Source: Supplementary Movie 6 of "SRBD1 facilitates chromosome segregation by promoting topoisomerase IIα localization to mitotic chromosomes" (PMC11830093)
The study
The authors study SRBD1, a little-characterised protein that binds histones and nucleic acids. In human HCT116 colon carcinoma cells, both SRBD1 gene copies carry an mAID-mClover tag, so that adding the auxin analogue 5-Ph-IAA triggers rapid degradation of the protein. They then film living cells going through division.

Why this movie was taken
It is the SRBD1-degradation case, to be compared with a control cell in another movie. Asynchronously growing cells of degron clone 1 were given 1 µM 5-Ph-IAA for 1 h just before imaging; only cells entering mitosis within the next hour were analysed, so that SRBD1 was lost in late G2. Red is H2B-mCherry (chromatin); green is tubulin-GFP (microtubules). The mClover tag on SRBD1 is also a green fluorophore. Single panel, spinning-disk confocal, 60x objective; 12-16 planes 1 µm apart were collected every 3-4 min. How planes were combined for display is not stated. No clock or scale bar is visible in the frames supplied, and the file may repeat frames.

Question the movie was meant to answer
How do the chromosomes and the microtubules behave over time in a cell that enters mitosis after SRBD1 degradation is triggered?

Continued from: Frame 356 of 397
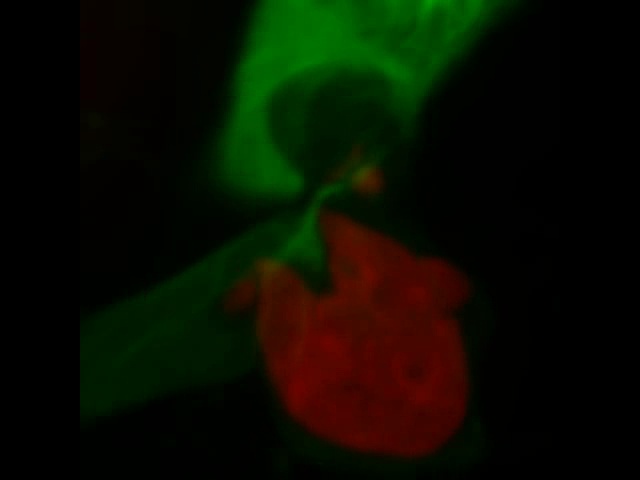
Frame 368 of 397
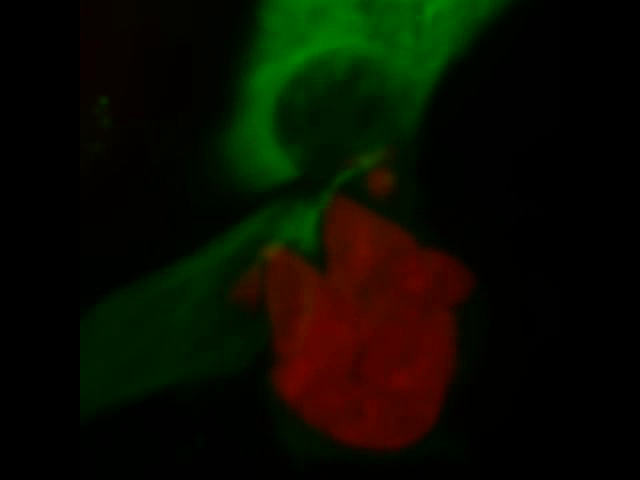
The cell still has not cut its microtubule link, which now runs along the chromatin thread rather than ending at the round H2B body. The link had straightened somewhat by the first new image. In the second it extends past the round body and overlaps the thread, leaving that body to one side. The round body is therefore probably a separate micronucleus, while the thread may be stretched chromatin caught within an unfinished bridge. No H2B visibly connects the thread to the main nucleus, and no midbody is distinct.

The nuclear notch narrowed from a broad pocket to a sharp V as its walls approached each other, with tubulin kept at its mouth and strands joining the brighter side process. The two lobes are probably being pressed or drawn together as the interphase array settles.

The rimmed H2B-poor spot vanished in the first new image, and a dark slit later appeared elsewhere, so my nucleolus reading is weaker; these may be folds or focus changes. The nucleus remains single and lobed. Probably 6–8 min passed.

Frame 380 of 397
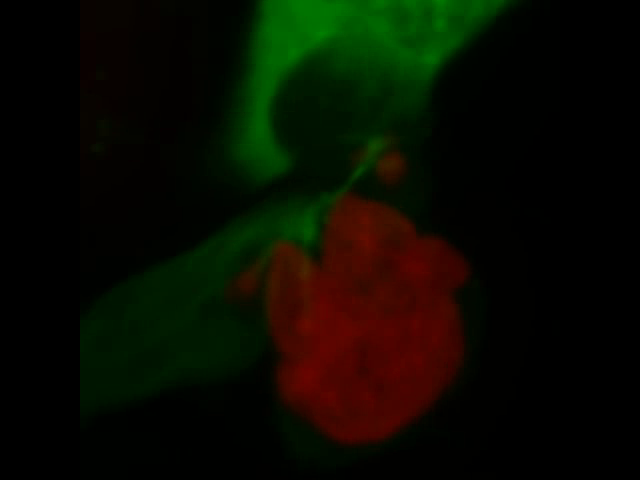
The cell keeps its microtubule link uncut, and the link has been pulled straighter and thinner. It changed little in the first new image. By the second, its curve had opened into an almost straight line from the notch mouth past the round H2B body, which moved slightly farther from the nucleus. Renewed tension between the compartments probably explains this. The H2B thread has shortened to a patch beside the link's far end, so the chromatin bridge has probably parted or recoiled there, although it could also have thinned below detection.

Tubulin has pushed back into the notch and follows the inner edge of the lobe nearest the side process, setting that lobe off as an oval. A small H2B body beside this lobe became rounder and more separate, with a tubulin strand nearby, so it may be another micronucleus or a bud.

The dark slit persisted and several H2B-poor spots appeared, modestly reviving the nucleolus reading. The main nucleus remains single and lobed. Probably 6–8 min passed.

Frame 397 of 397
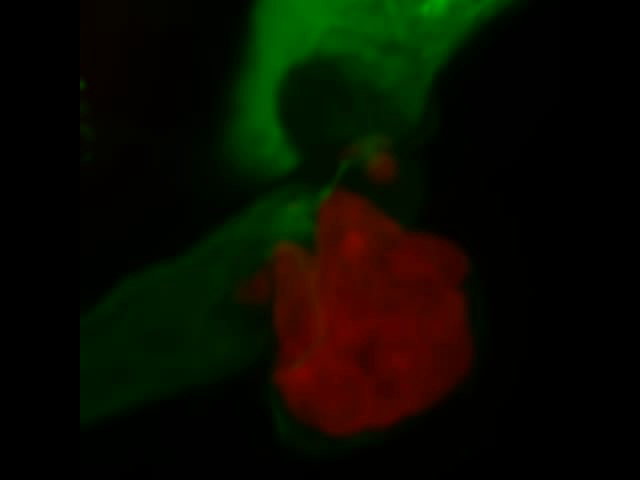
The cell ends the movie with its chromosomes still in one lobed nucleus and its microtubule link uncut. The link became uneven in the first new image, then thinned and bent. Its far end is now a diffuse tubulin haze among the H2B scraps, so the tension I inferred earlier did not last. The bridge may be starting to disassemble, but it could also be leaving focus, and abscission is not visible.

Tubulin lengthened along the inner edge of the oval lobe into a curved seam reaching almost to the opposite nuclear margin, so microtubules probably lie in a deep nuclear fold. H2B-poor spots near the nuclear base persist and sharpen, which favours nucleoli. The small body beside the lobe blurred, leaving its separateness uncertain.

Overall, this cell condensed its chromosomes, built a bipolar spindle and aligned them about as tightly as a control cell, only later. It then appeared to start anaphase, but its sisters did not part, and a lopsided cytokinesis left nearly all the chromatin on one side. Sister chromatids that stayed entangled would probably explain this. The control cell, given the same drug, separated its sisters normally, which points to SRBD1 loss, though each is one cell and depletion is not shown.

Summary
To divide, a cell must condense and disentangle its sister chromatids, attach them to a bipolar spindle, separate them and then cleave between them. This cell managed everything up to alignment, but not segregation. Times assume each distinct image (held for six frames) is one 3–4 min acquisition.

Chromosomes condensed in prophase (frame 1) and formed a prometaphase rosette by frame 37 (about 18–24 min). The spindle was bipolar by frame 50. By frames 140–159 (about 70–110 min) the chromosomes formed a band as narrow, relative to the spindle, as a control cell's plate. At frame 164 thick rods gave way to a fine mesh, the change that came one image before separation in the control. Here the sisters stayed together, the spindle shortened by about a fifth by frame 177 and a third by frame 183, and the chromatin compacted into one block (frames 181–200). Microtubule bundles then converged around a narrowing neck while nearly all the chromatin moved to one side (frames 261–291). About 2–3% of the H2B was left behind. A microtubule link, with a faint H2B thread along it at frames 320–331, persisted to frame 397 (about 3.3–4.4 h).

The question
After degradation was triggered, the chromosomes condensed, engaged a bipolar spindle and aligned, but late: about 80–110 min passed from envelope breakdown to the mesh stage, against 45–60 min in the control. They then went through the chromatin changes of anaphase without separating into two sister masses. The spindle shortened where the control's lengthened, and its microtubules became astral fibres, then bright bundles, then an interphase-like array with a persistent link. The result was one lobed nucleus plus scraps.

The movie answers the descriptive question fairly clearly for one cell, although focus and plane display limit detail. The control received the same drug and divided normally, and another degradation movie from the study shows the same order of plate, mesh and unseparated mass. This supports SRBD1 loss as the cause, but depletion itself is not shown and entangled sisters are an inference.

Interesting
1. Anaphase seems to have been triggered and to have failed mechanically. Shortening kinetochore fibres on joined sisters would pull the poles inward, as seen (frames 164–183). In fly cells lacking topoisomerase II, cohesin is degraded and mitosis ends on time with sisters unseparated (PMC2525683). I am fairly sure of the failed segregation and moderately sure that anaphase began. Securin and cyclin B1 reporters, a separase sensor and marked centromeres would test it.

2. Two microtubule bundles came to less than half their separation and brightened around a chromatin finger before it vanished (frames 261–291), as the control's midzone did during cleavage. A late furrow probably closed on undivided chromatin, leaving a nearly chromatin-free compartment, perhaps the rounded body seen by the neighbour from about frame 350. My confidence is moderate, and lower for the rounded body. Membrane, PRC1, anillin and CHMP4B markers, with deeper z-stacks, would test it.

3. Microtubules lay in clefts of the re-forming nucleus, ending as a curved seam (frames 241, 332, 397). They may mould its lobes by blocking chromatin from coalescing. The association is fairly secure but causation is not. Lamin imaging, with nocodazole added after exit, could show whether the folds relax.

